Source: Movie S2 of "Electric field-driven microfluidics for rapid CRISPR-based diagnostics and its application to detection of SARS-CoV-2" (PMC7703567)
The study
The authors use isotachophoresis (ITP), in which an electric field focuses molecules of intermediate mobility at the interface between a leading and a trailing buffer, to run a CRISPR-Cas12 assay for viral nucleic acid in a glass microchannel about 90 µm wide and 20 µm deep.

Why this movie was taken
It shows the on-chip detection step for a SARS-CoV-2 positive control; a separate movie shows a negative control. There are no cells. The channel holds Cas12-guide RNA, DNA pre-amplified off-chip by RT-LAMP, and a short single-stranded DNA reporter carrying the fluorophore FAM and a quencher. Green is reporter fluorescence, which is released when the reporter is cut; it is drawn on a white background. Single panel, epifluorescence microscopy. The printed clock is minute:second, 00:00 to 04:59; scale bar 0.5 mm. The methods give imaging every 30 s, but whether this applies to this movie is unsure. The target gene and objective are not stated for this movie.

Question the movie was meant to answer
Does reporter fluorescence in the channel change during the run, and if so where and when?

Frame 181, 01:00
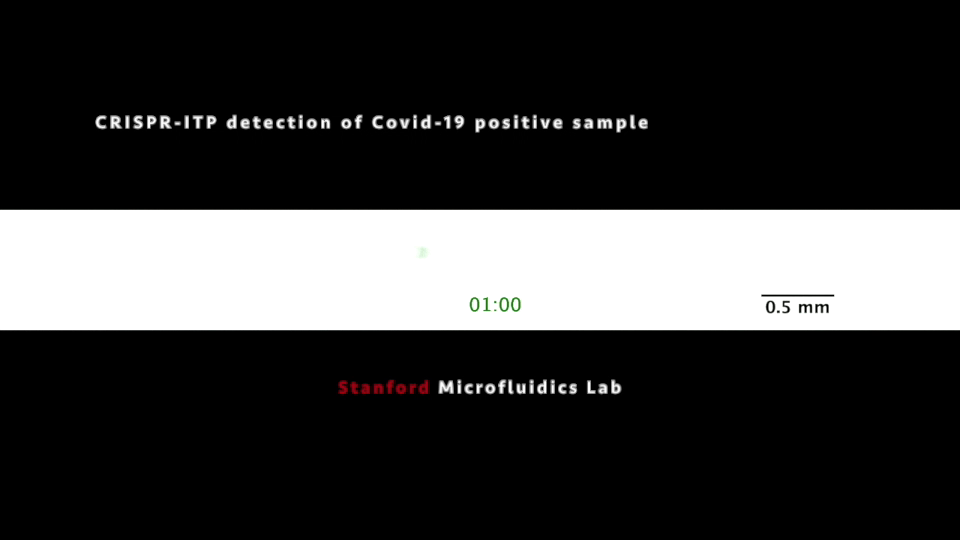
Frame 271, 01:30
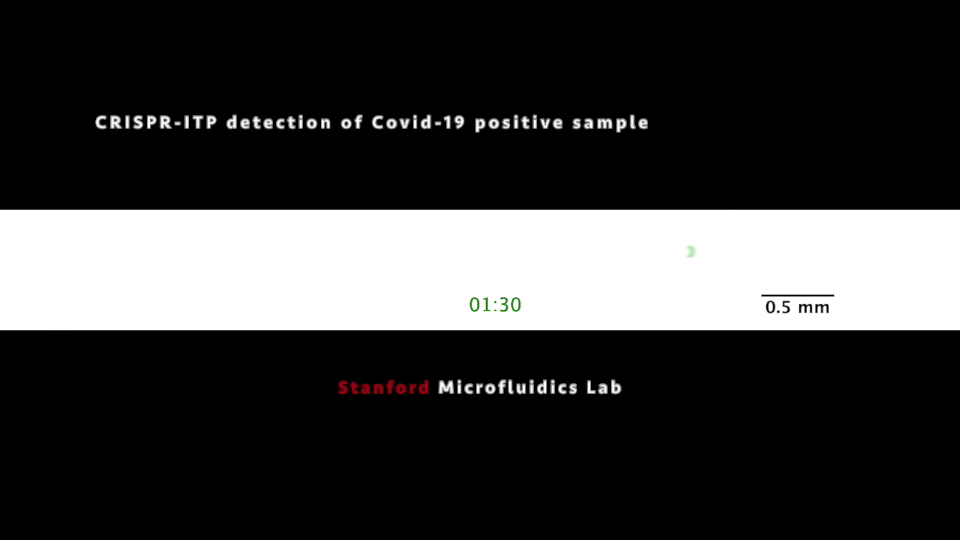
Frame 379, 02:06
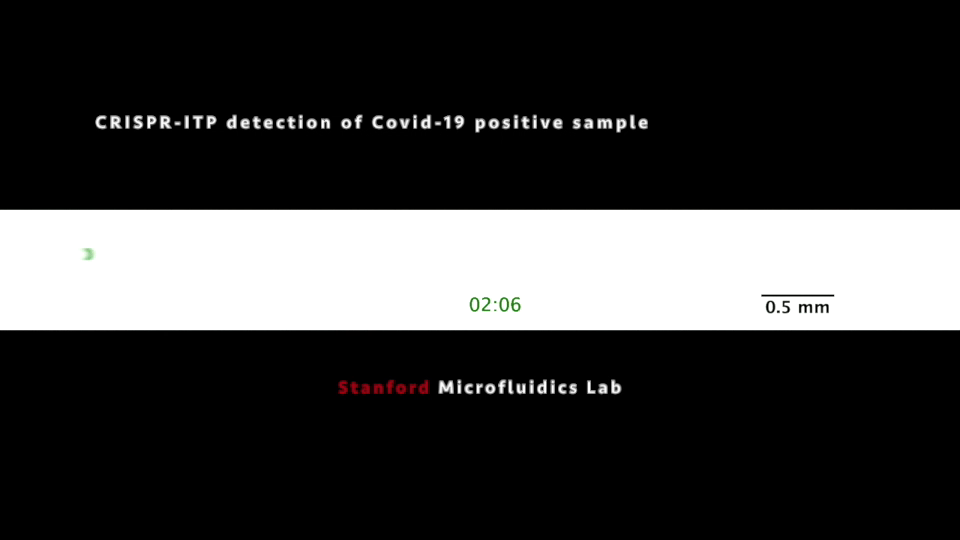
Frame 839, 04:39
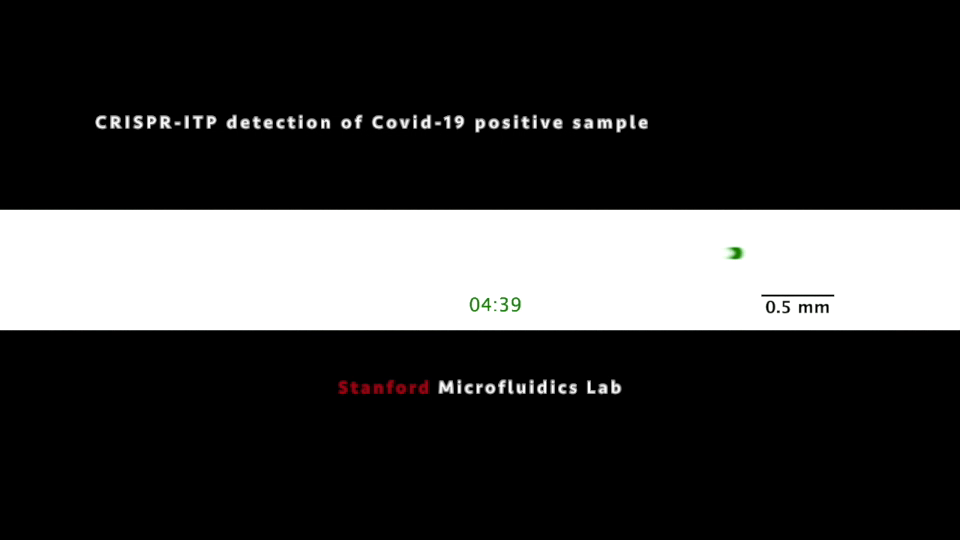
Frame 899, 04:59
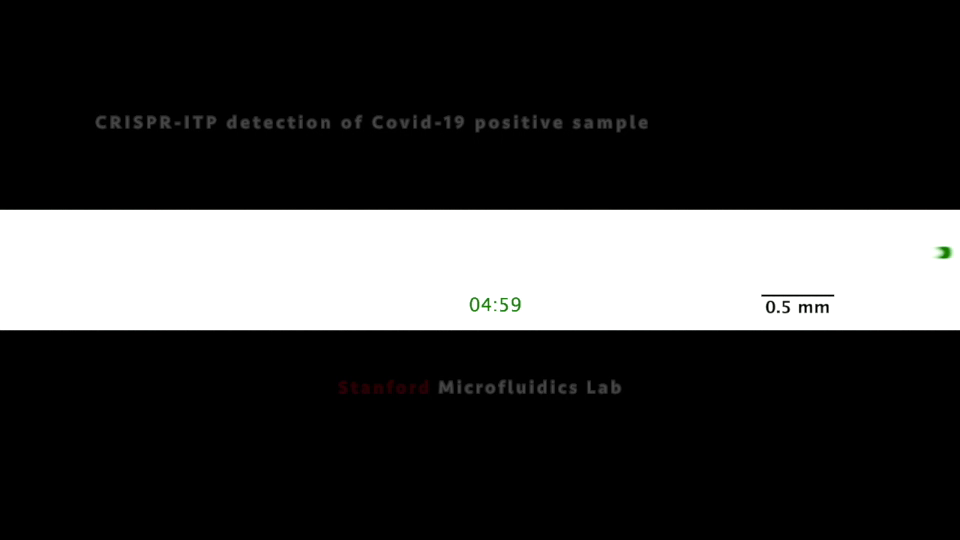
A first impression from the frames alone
Unquenched FAM sits in a forward-bulging crescent that deepens and lengthens as product builds up. Frames: the zone is bowed from about 00:30. By 04:16-04:25 it has a dense front, two arms trailing along the walls and a pale core behind the front. The notes measured about a quarter more length before the display limit was reached, at nearly constant speed. The notes also report that the negative-control and co-focusing zones lack arms. Established: unequal electroosmotic flow in the two buffers drives internal pressure flow that can bow an ITP boundary. In anionic ITP against the wall flow, the trailing-buffer side pushes the centre forward. Inference: as trailing buffer fills more of the channel, that forward push should weaken, so a crescent that deepens is not what the simplest wall-flow model predicts. A load-dependent cause is possible. Amplified DNA or cut reporter may reach amounts that change local conductivity, broaden the zone, or segregate molecules of different mobility. Adsorption to the walls that changes their charge could also act. If so, zone shape would be a second, unplanned readout of nucleic acid load.

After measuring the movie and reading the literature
Glowing DNA band bows more as it brightens
In one virus-positive run the moving band of cut reporter is bent into a forward-pointing crescent that lengthens and deepens while it brightens, whereas the faint band in the one virus-negative movie is flat; why it bends was not tested.

What is untested comes first: nothing in these files can identify the cause. That needs unrelated LAMP DNA, pre-cut reporter alone, coated walls and raw images.

What is seen: in the one LAMP-positive movie, the moving band is a crescent. Its centre leads its edges by about 1.4 px (10 um) early and 2.6 px (18 um) at frames 630-715, before saturation. Its length at the 20% level grows from 10.1 to 14.4 px over frames 230-715. The front stops bending by about frame 360; later deepening is in the rear arms.

A clipped white floor explains part of this, not all. Any monotonic display curve applied to the late band fits the early band poorly; one axial stretch, rising from 0.73 to 0.99, removes most of the error. The last minute is saturated and its extra deepening should be ignored.

The one negative movie has a very faint band, recovered by co-moving averaging. It is flat (-0.18 and -0.08 px, bootstrap SD 0.32 and 0.21), while positive bands planted in that movie at the same faintness return 2.0-3.1 px. In the co-focusing movie, with a prepared template and no LAMP product, bow is 1-2% of channel height, against roughly 17-25% in the positive.

Printed stills are mixed. The Fig. 1B strip bends from 120 s, but may be this same run. About 7 of 7 bright 5-minute bands in Fig. 2F look bowed, including RNase P in the pooled-negative sample. The three positive insets in Fig. 1D look near-straight.

Loading of the interface by amplified DNA is possible: under assumed yields, LAMP product at a tenth of the mix would fill 10-40 um after 12.5 mm, like the observed lengthening. Several results speak against a simple load rule: between frames 40 and 200 signal nearly triples with no change in bow; the first rise in bow coincides with a change in speed (2.3 to about 3 px/frame); the front's bow is flat later; and Fig. 1D. Wall fouling differing between runs would explain the mixed stills about as well. The negative also shows intact, not cut, reporter.

So the first reader's observation stands, with 'nearly constant speed' wrong for the first 80 s. Its mechanism cannot be decided. Its argument that deepening contradicts wall flow is weak, since voltage varies only about 15%. Curved ITP zones are known; the nearest paper opened describes geometry-driven ones (PMC5585209). What is new is the measured growth and the contrast with one negative.

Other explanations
1. Wall fouling or run-to-run wall charge (about 25%). For: one chip reused with repeated washes, 0.1% PVP; could explain flat S3, near-straight Fig. 1D and bowed S2 together. Against: about 7 bright zones in Fig. 2F all look bowed. Untested.
2. Unequal electroosmosis between buffers, independent of load (about 20%). For: known cause of bowed fronts, right direction; speed change early. Against: nominally same chip, buffers and current give a flat negative; voltage varies only about 15%, so little change of bow is expected - which also means the deepening is only weak evidence against it.
3. Molecule identity (about 15%): cut FAM fragment sits elsewhere in the interface than the intact reporter that gives the negative's signal. For: the two movies show different molecules; reporter leads Cas12-guide by about 20 um. Against: does not alone explain growth. Untested.
4. Display or illumination alone (about 5%). For: clipped floor, saturation, uneven light. Against: monotonic-curve test and planted-zone control.

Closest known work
PMC7703567 (opened; source): prints the crescent, including its growth across the Fig. 1B strip, without comment in the passages read.
PMC5585209 (opened by passages), nearest other paper: curved ITP interface with 'legs' leading along side walls where a wide chamber narrows, from the decaying field and worsened by heating. Same: curved ITP zone with wall arms. Differs: geometry-driven, arms lead rather than trail, no positive/negative comparison. 
PMC7690402, PMC12596348 (openings only, not opened): dye ITP and stacking imaging.
Bowing of ITP fronts by unequal electroosmosis is established knowledge; the primary papers were not found in the open collection and not checked. Left as new: only the measured growth and the positive/negative contrast. Searches cover open titles/abstracts only.

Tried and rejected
Gain, gain plus floor, and arbitrary monotonic display curve as full explanations: insufficient before saturation. Post-721 frames: excluded as saturated. Field changes: located; they change brightness, and the trend continues within fields. Frozen frames: only the empty start and one gap. Negative too faint to show a bow: rejected by planted S2 zones. Two S1 measurements failed because of printed text and were discarded; a check replaces them.

